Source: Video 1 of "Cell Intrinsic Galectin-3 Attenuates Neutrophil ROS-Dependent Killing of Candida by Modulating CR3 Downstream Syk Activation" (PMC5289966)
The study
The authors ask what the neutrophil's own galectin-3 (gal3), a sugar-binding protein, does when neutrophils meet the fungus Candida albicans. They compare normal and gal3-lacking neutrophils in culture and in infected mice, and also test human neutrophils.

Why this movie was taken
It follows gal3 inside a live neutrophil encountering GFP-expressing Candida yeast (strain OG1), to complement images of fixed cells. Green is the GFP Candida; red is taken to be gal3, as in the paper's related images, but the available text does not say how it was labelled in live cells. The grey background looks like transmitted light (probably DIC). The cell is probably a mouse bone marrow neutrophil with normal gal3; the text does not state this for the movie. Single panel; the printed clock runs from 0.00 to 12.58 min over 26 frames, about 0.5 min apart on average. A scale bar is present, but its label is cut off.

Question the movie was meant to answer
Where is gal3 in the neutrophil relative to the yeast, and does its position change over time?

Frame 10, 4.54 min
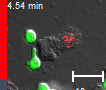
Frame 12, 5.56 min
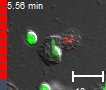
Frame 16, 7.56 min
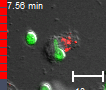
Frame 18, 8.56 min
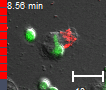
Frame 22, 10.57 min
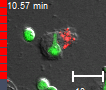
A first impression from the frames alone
The captured fungus turns one way during capture, then reverses and turns steadily for over 5 min. The notes report about 20° of turning at 10.57-12.07 min, but the whole movie shows a longer pattern. By eye, the body-to-tip axis leans one way through 7.06 min, by roughly 20° from its starting direction. It then reverses and turns steadily, by about 45° in total by 12.58 min, so the tip moves toward the gal3-rich rear. The reversal comes when the yeast body first abuts the rear, and well before the wall loses its bright relief (about 10.5 min). Inference: the rear may act as a pivot, or cortical flow or microtubule motors may align elongated cargo with the cell axis to fit it in. A steady turn in one direction is less like passive jostling.

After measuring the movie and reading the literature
Captured fungus swings round inside a neutrophil
In one neutrophil, a captured Candida cell with a short tube leans one way, stays nearly still for about two minutes, then swings about 30 degrees the other way in two minutes; what turns it is untested.

This is one Candida cell in one neutrophil. The movie cannot say what turns it: there is no cytoskeletal marker, drug, 3D view or second cell. What can be tested is whether it turns as described.

The fungus carries a short germ tube, which makes its angle measurable; imposed test rotations were recovered within about 2 degrees. Between 4.54 and 7.06 min it leans 20 degrees one way (12 for the tube alone). By 12.58 min it has come back 41 degrees (35 for the tube), near the reader's 45. The reversal falls in the frame where its body first comes within about 2 pixels of the red rear.

The return is not steady. From 8.06 to 10.07 min the fungus hardly turns; it then swings 31-34 degrees in two minutes and nearly stops. Contact with the rear thus precedes the main swing by about three minutes, which does not fit a simple pivot. The first turn is less secure, because the fungus looks shorter and dimmer then, as tilt or partial cover would give. Before visible capture the same fungus turned 16 degrees in a minute, so turning of this size is not special to captured cargo.

The main swing looks in-plane: projected length is stable, the tip moves about 8 pixels and the body about one. The neutrophil also changes shape. Its long axis, measured with the fungus removed, turns about 31 degrees the same way over the same frames, and its bent waist fills out. I therefore favour a stiff load moved by reshaping of the cell, at about 45%. Several measurements go against this. The fungus turns first (22 degrees against 6 by frame 23); the cell's upper edge does not turn; frame-to-frame changes do not correlate significantly; and the red rear pattern does not clearly rotate. Active force on the fungus therefore remains open. Alignment to the cell axis is weak: the fungus ends about 45 degrees off it.

The paper uses the movie only to say that gal3 approaches engulfed Candida without binding it. Six main figures show no orientation data; the Figure S1 image could not be displayed. The nearest paper opened reports bead phagosomes rotating along microtubules in macrophages after a slow phase; another shows macrophages bending engulfed Candida hyphae by actin-myosin force. My searches found no report of this turn in a neutrophil. What is left as new is a single instance of a known kind of cargo handling.

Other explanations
1. Active torque on the fungus (microtubule motors on a closed phagosome, or local cortical flow), about 20%. For: fungus turns before the cell axis and relative to the rear; nocodazole-sensitive phagosome rotation is published (PMC9512794). Against: no marker; cell axis later turns too; much larger, slower cargo; closure of the phagosome not shown.
2. Active alignment with the cell axis to fit the cargo, about 10%. For: fungus-to-axis angle falls from 60-66 deg (frames 14-16) to 36-45 (frames 22-26). Against: already 49-54 in frames 17-21, and rising 36 to 45 in frames 23-26; never aligned.
3. Rear as pivot, about 5%. For: gap smallest near the reversal. Against: about 2 min beside the rear with almost no turning, and in the main swing the tip moves towards the rear while the body stays.
4. Tilt, focus or partial visibility, about 10% for the main swing; likely a substantial part of the first turn (about 60%). For: length, GFP and bulge changes in frames 12-17. Against, main swing: stable length and bulge.
5. Passive or random turning of loosely held cargo, about 10%. For: 16 deg in 1 min before capture. Against: five successive frames in one direction, which is one run only.
6. Drift, compression or fitting error: rejected; drift is translation, rotation control accurate to about 2 deg.

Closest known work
Nearest: PMC9512794 (opened, passages): phagosomes carrying 1 um snowman beads in macrophages move slowly, then rotate at up to 0.15 rad/s, nocodazole-sensitive. Same: asymmetric cargo turning minutes after uptake. Differs: beads, macrophages, many particles, about 35 times faster than the 15 deg/min here.
PMC8053999 (opened, passages): macrophages fold engulfed C. albicans hyphae by actin-myosin, not blocked by colchicine. Same: force on engulfed elongated Candida. Differs: bending, not whole-body turning; macrophages; no match for 'rotat' or 'reorient'.
PMC3305454 (opened, passages): macrophages take up germ tubes in any orientation, end-on faster; contact angle, not later turning, in the passages read.
PMC7416115 (opened, passages): uptake of elongated targets in Dictyostelium; no target rotation found. PMC5719076 (opened by keyword, no match).
Left as new: only one instance of germ-tube Candida swinging in a neutrophil.

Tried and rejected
Whole-fungus moments: biased by the side bulge, so body-tip and tube angles were used. Noisy tube fits were replaced by row-by-row midlines. Background drift matching failed in frames 10-12; angles do not depend on it. Simple rigid co-rotation of cell and fungus: tested with the fungus removed and with the upper edge, and not supported. Red displacement: red pixels in the final tube zone go from 19-20 (frames 21-22) to 5, then 0-3 (frames 23-26) of 86 px; green overlay may hide red, so pushing of gal3 is not claimed.

